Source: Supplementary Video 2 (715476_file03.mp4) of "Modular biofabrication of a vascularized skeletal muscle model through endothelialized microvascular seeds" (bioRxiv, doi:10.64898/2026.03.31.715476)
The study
The authors build engineered skeletal muscle and vessel-like modules separately by rotary wet-spinning, then assemble them. For muscle, mouse C2C12 myoblasts in a fibrinogen-based core are extruded inside an alginate-based shell, and the continuous core-shell fibre is wound on a drum into a bundle of parallel threads.

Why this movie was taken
It is part of the functional characterisation of the muscle-only constructs, at day 18 of culture; from cell confluence they were kept in low-serum (2% horse serum) differentiation medium. No electrical or chemical stimulation is described. The view is a single greyscale panel, apparently transmitted light, with no fluorescent marker; several fibres of a bundle run roughly horizontally. Recorded with NIS-Elements software. No clock or scale bar is visible in the frames supplied, and the frame interval is not stated; of 195 frames only about 49 are distinct, so many are repeats.

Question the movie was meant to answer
Do the fibres of the bundle move without stimulation, and if so, where, when, and how do different fibres compare?

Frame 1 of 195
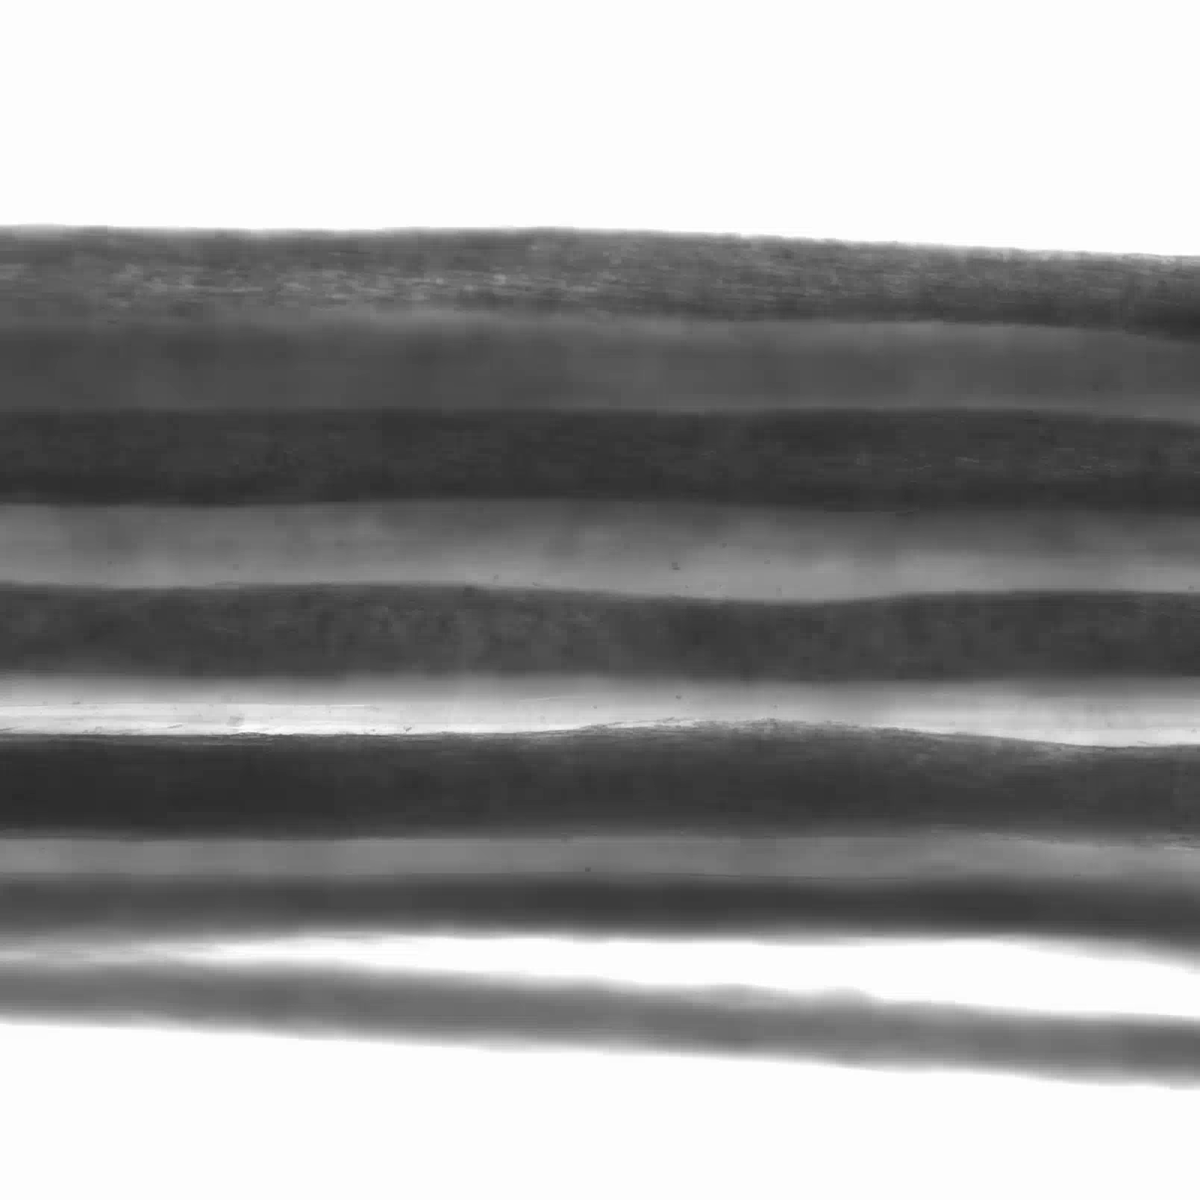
The bundle is engineered skeletal muscle: C2C12 myoblasts were spun in a fibrinogen-based core within an alginate-based shell, and after 18 days, much of it in low serum, many have probably fused into multinucleated myotubes. About six dense threads lie side by side, dark because packed cells and matrix scatter and absorb light, with paler bands between some that are probably out-of-focus threads or thinner material. Fine lengthwise streaks in the uppermost thread and along the upper edge of the fourth fit cells aligned with the fibre axis, as expected from confinement in a narrow core, although single myotubes and sarcomeres cannot be resolved.

In mature myotubes, a membrane action potential makes the sarcoplasmic reticulum release calcium, which lets myosin pull on actin; aligned myotubes would shorten the thread along its length. Without nerve or electrodes, C2C12 myotubes in other cultures can still twitch when their membranes depolarise spontaneously. The movie asks whether that happens here, and whether threads act together or independently; each could pace itself, yet passively drag its neighbours.

For now the threads are continuous and nearly straight, with gentle undulations and a small bump on the lowest one. One frame cannot distinguish rest from steady tension, so this is the reference position.

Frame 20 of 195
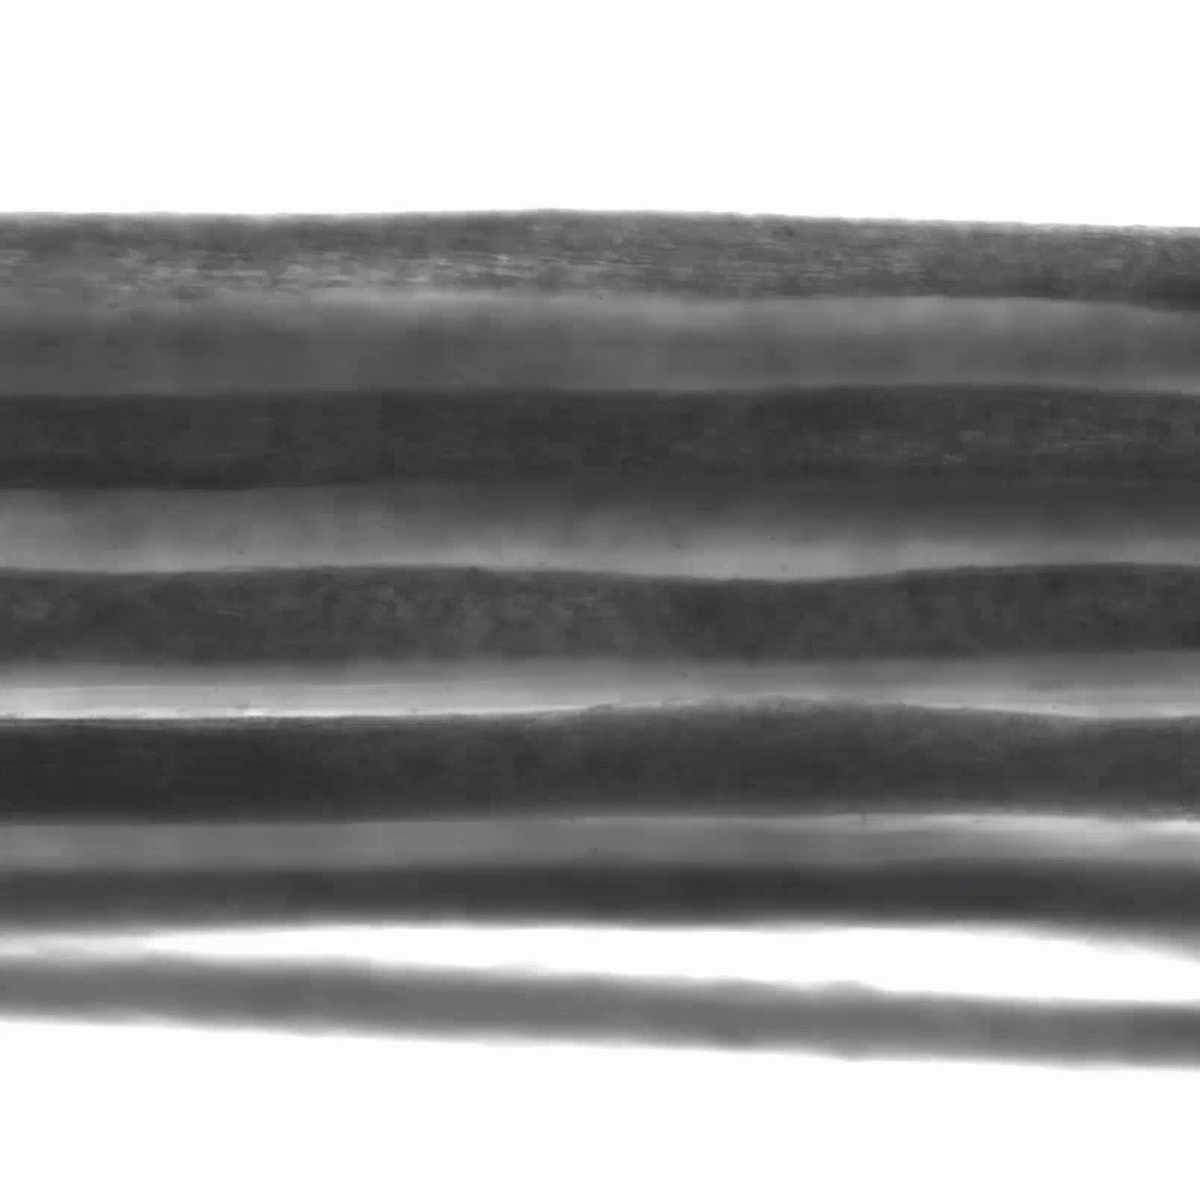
The bundle stays still at first, then the whole group jerks upward between two neighbouring frames, probably because myotubes in at least one thread have twitched without any applied stimulus. All the threads swing sideways the same way, farther toward the right end of the view than the left, and no thread has clearly shortened along its axis. A twitch whose pull acts mostly outside the view, or on a slightly curved, anchored thread, could straighten or lift it and carry its neighbours along.

The motion is not rigid: the lowest thread hardly moves at its left end, and the space between the fourth and fifth threads opens and brightens toward the right. That argues against a simple camera or stage shift, although a bump to the dish or flowing medium could still displace soft threads. Fine streaks on the fourth thread's edge blur, so it probably also moved in depth. Which thread generated the force cannot yet be told; a return to the starting position would favour a twitch.

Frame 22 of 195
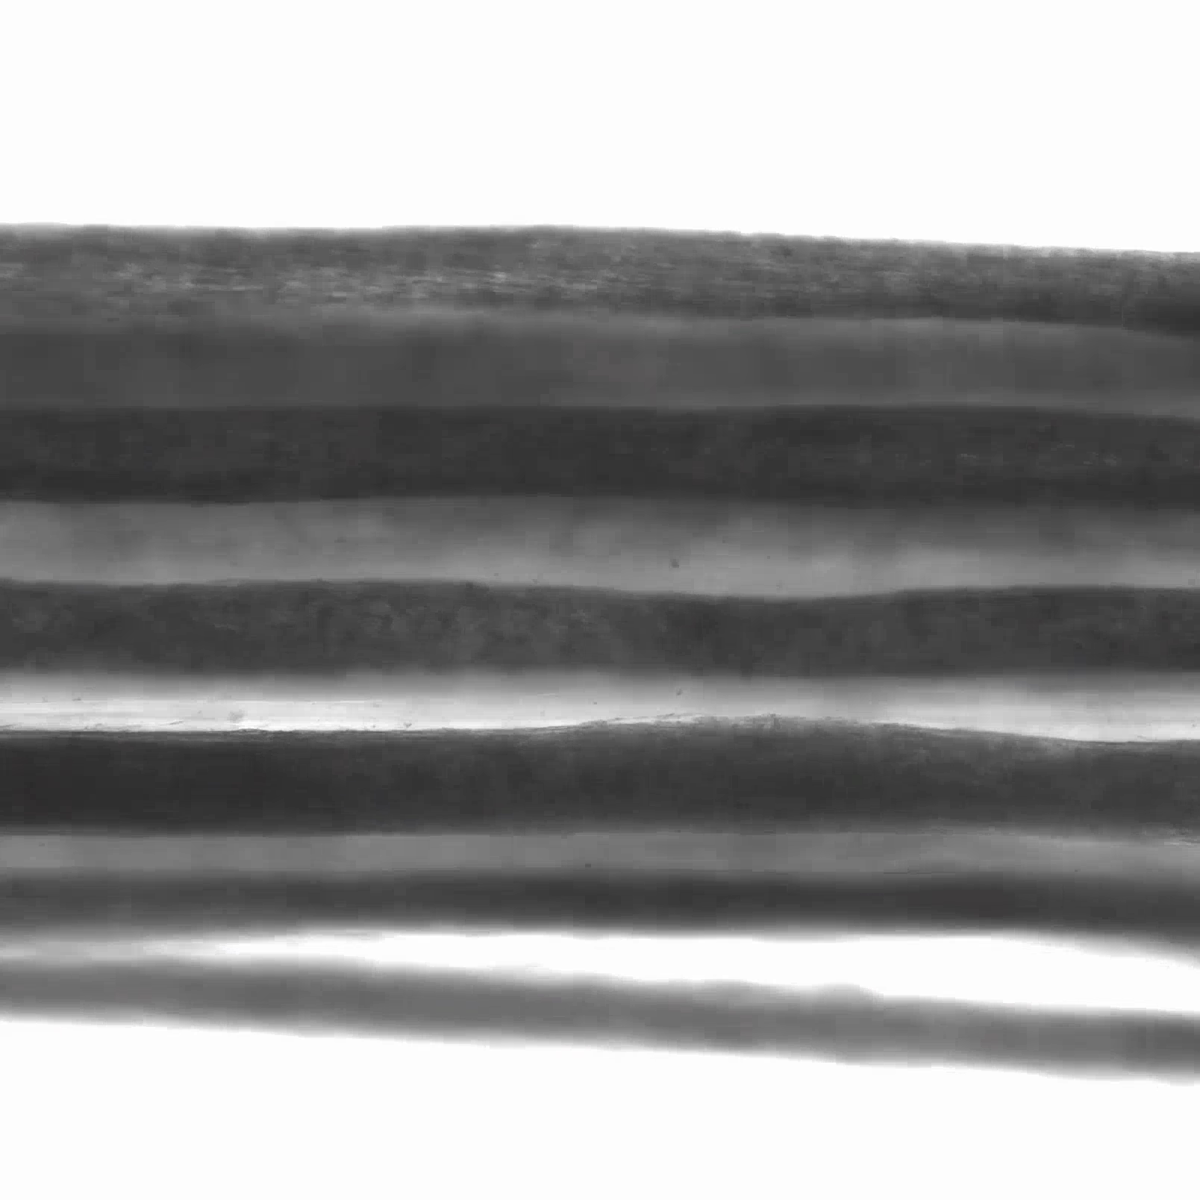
The bundle is now swinging back the way it came, which fits muscle relaxing: as the sarcoplasmic reticulum takes calcium back up, cross-bridges detach and the stretched matrix and anchorage recoil. Calcium and tension are inferred here, not seen. The topmost thread leads, giving up nearly two thirds of its rise at the right end in the first step, while the fourth gives up less than half and makes as large a return in the second.

The lower pair moves the opposite way at first. While the upper four fall, the fifth and sixth still creep upward, the sixth most clearly at its left end, and only then do they follow down, so the space between the fourth and fifth narrows. Threads moving in opposite directions at once cannot be a plain stage shift. Force probably falls first at or near the upper threads, with the lower two trailing through loose contact or fluid, though later activity of their own is possible. Flowing medium is not excluded.

Fine streaks along the fourth thread's upper edge sharpen again, suggesting it also settled back in depth. No thread visibly lengthens along its axis.

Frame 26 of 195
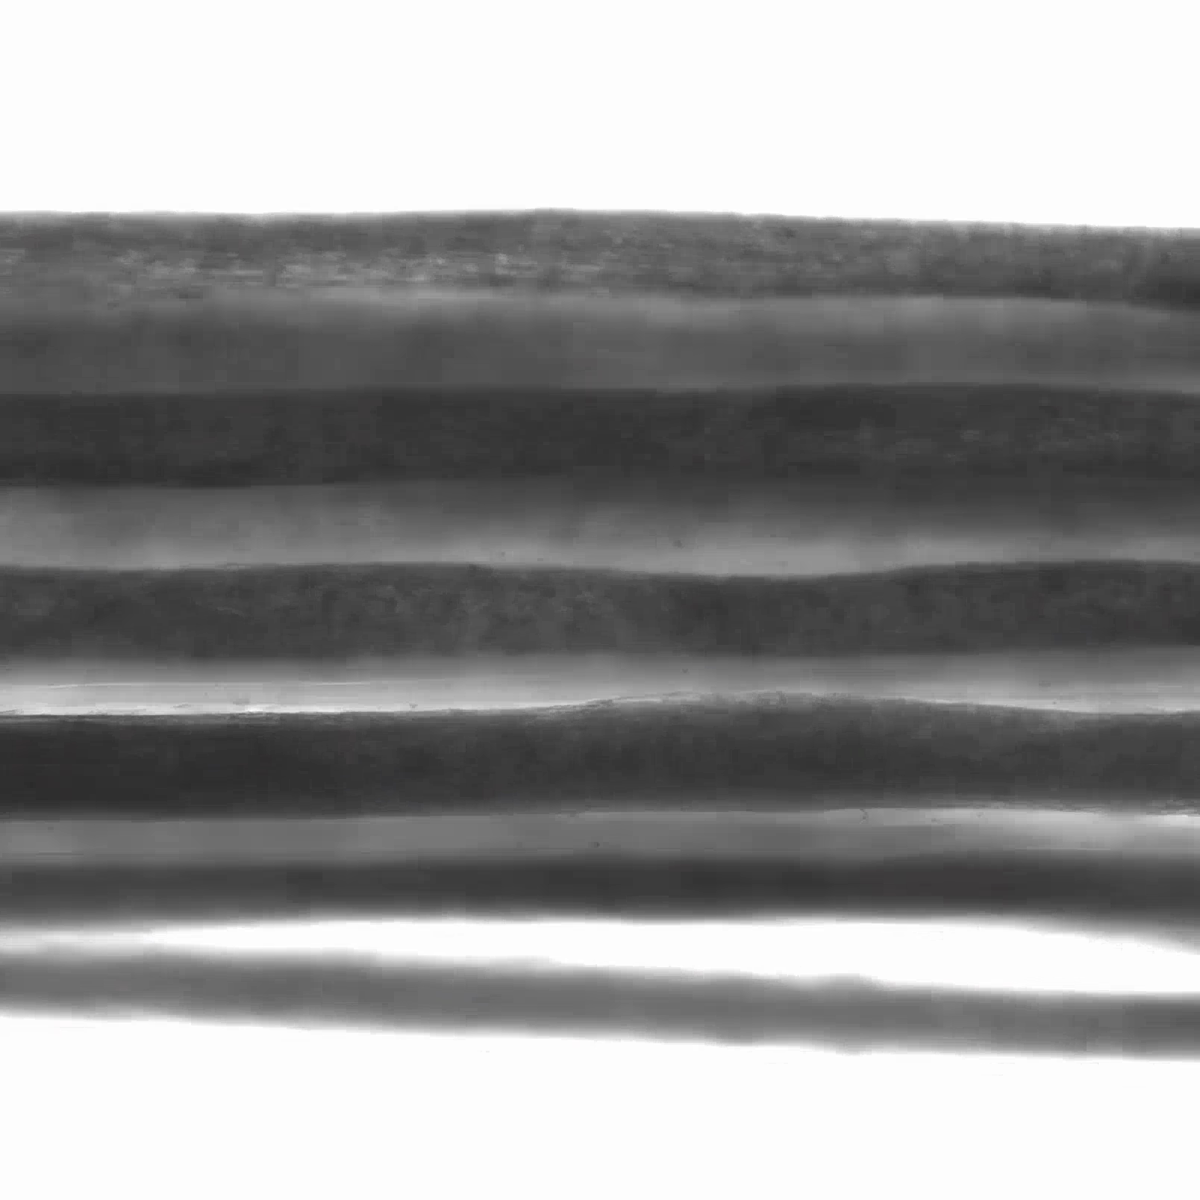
The bundle twitches a second time, which strengthens the case for spontaneous, repeated contraction. The threads settle slightly, and then the topmost starts first: its right end lifts one frame before the main jerk, while its left end and the threads below have hardly moved. In the next frame all rise together, the upper four swinging nearly twice as far at the right end as at the left, by up to about a third of a thread's width. This early lift suggests that the pull reaches the topmost thread's right end first and spreads down and along the bundle from there.

The space between the fourth and fifth threads reopens and brightens toward the right, because the fifth travels only about two thirds as far there. The sixth rises far less at its left end than at its right. Repeating this uneven pattern suggests that the same myotubes, or the same mechanical linkage, shape each pull, and makes a single chance bump less likely. Recurring disturbance of the medium would still need excluding.

Probably a group of myotubes depolarises again after relaxing, releasing calcium and re-engaging myosin. The order fits an active upper region dragging the rest, but two events do not establish a regular rhythm.

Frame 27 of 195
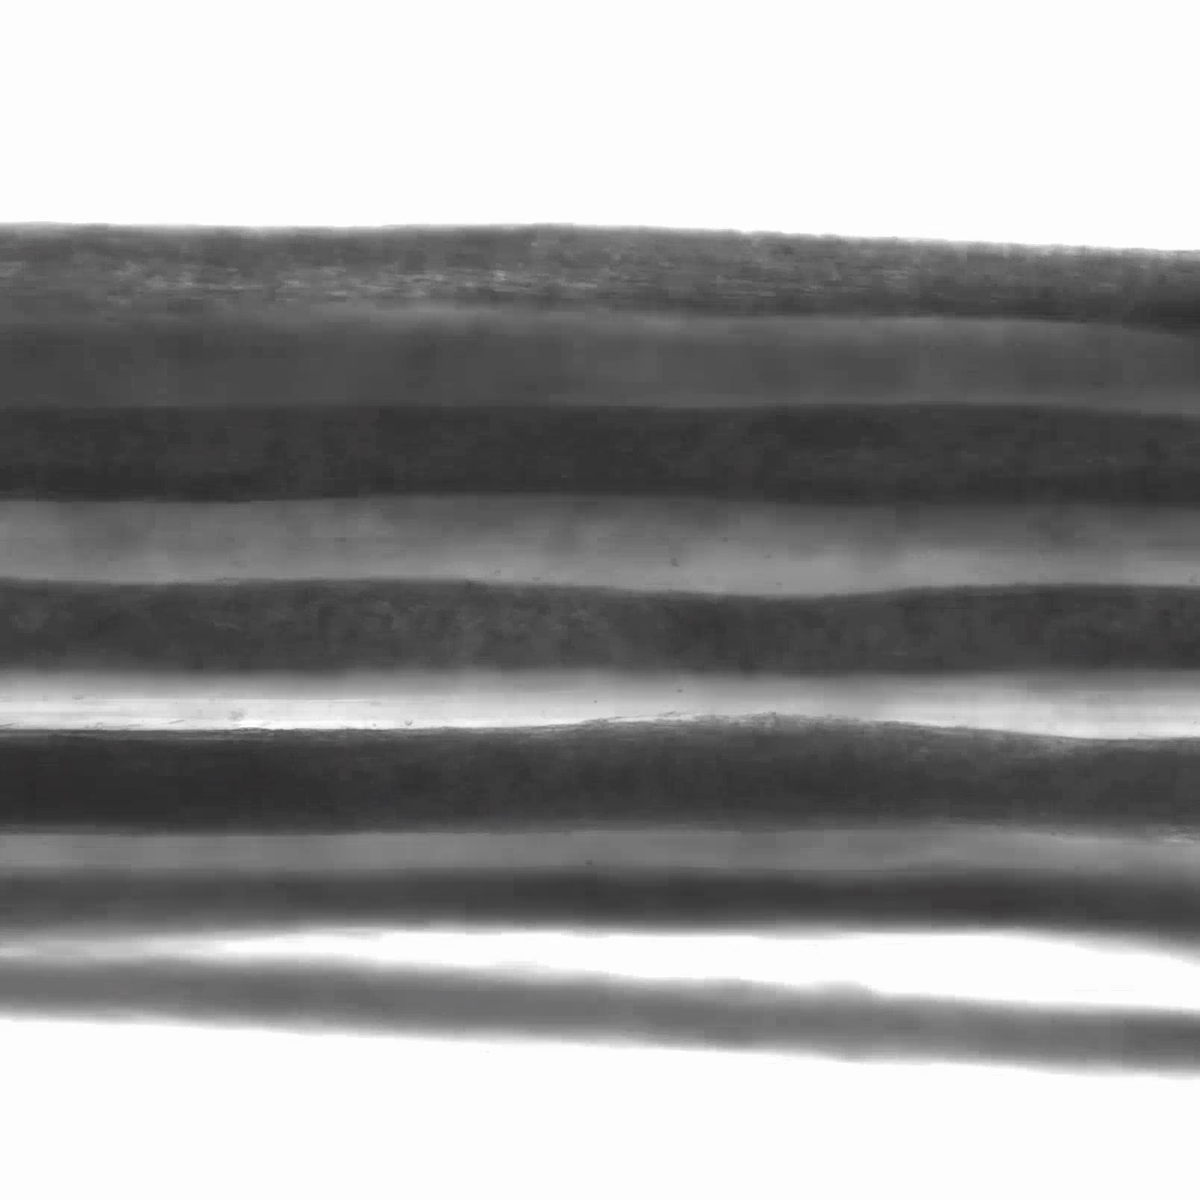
The second contraction is already giving way: the bundle swings back in the very next frame, so force was not held as a sustained contracture. That fits a brief twitch in which the sarcoplasmic reticulum recaptures calcium, myosin lets go of actin, and the stretched matrix and anchorage recoil, although calcium and force are not measured here.

The upper four threads return farther at the right end than at the left, while the fifth moves only about half as far as the fourth there, so the space between them narrows and dims. The sixth moves little at its left end but swings clearly at its right, as if it turns about a restrained region.

The lower pair falls in the same step as the upper threads but less completely: the topmost keeps about a fifth of its rise at the right, the fourth a quarter, and the fifth and sixth more than a third. They therefore still trail, as in the first relaxation, with the delay seen here as an unfinished return. This fits twitch-driven motion passed down through soft, viscous links. The active thread remains unidentified, and no thread clearly lengthens.

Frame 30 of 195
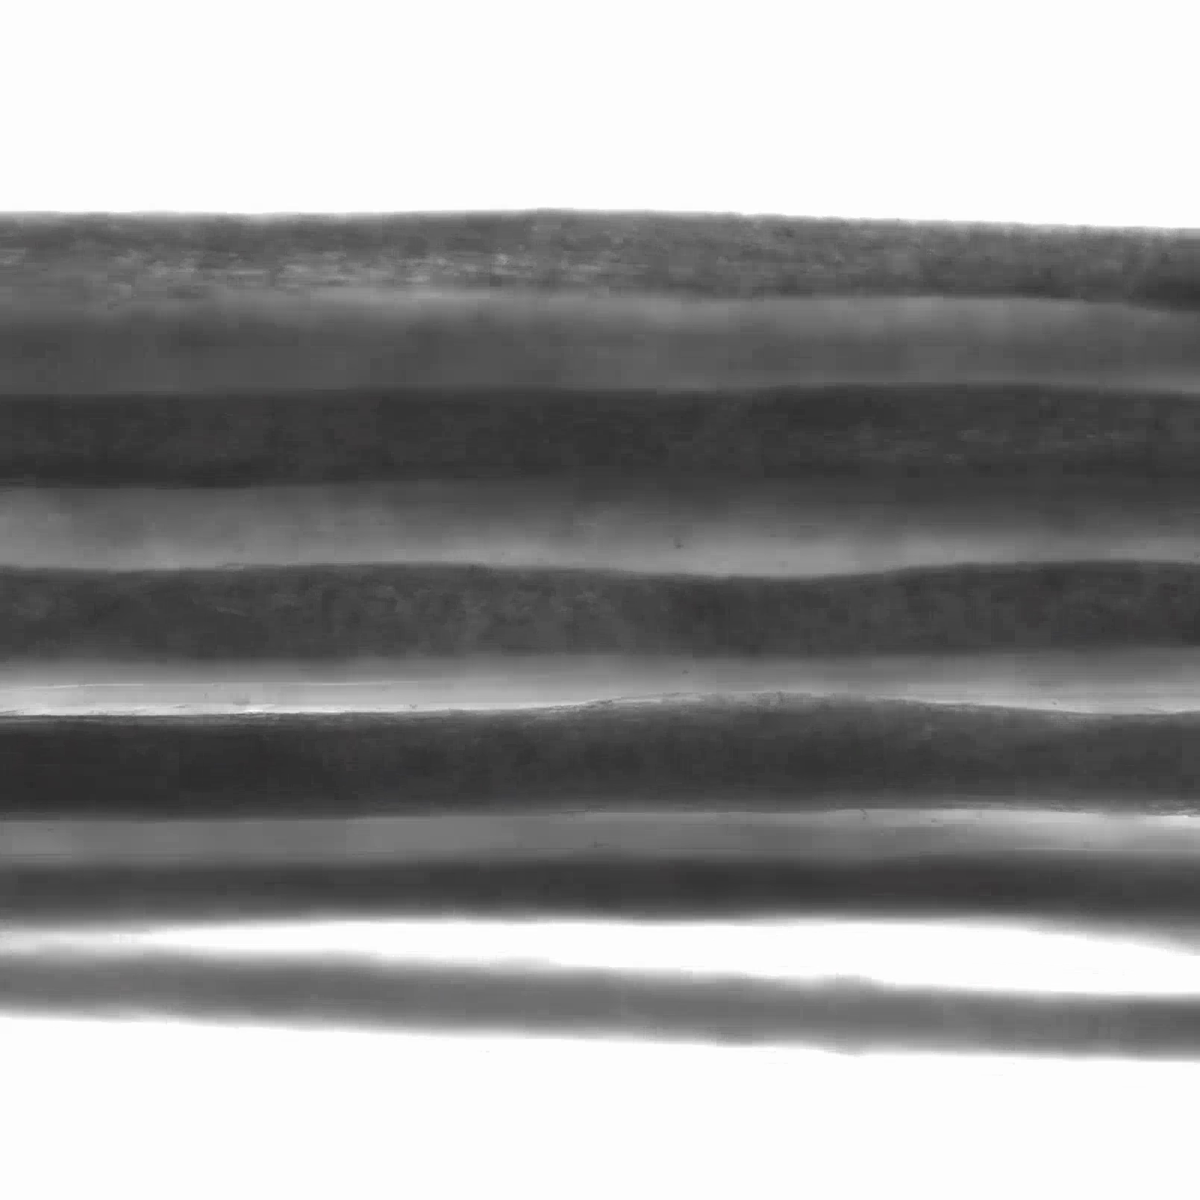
The bundle twitches a third time, in the same order as the second. For two frames after the previous recoil most threads only settle slightly further, as the stretched matrix would when the last force decays, but the topmost thread's right end has already begun to lift in the second of them. Then all jerk upward together. The upper four again swing about twice as far at the right end as at the left, and the sixth rises much less at its left end than at its right. This repeat of direction, shape and order makes chance bumps still less likely and fits one recurrent contractile source, near or pulling first on the topmost thread's right end, with the same anchorage.

Probably the same myotubes have recovered their excitability and depolarised again. This jerk comes four frames after the second, but the unknown frame interval prevents that from giving a rate.

The space between the fourth and fifth threads reopens as the fifth moves only about 60 per cent as far at the right. The sixth moves farther there than the fifth, so drag does not simply fade from thread to thread; separate anchorage or activity in the sixth is possible. The fourth's lower edge sharpens, suggesting tilt or movement in depth.

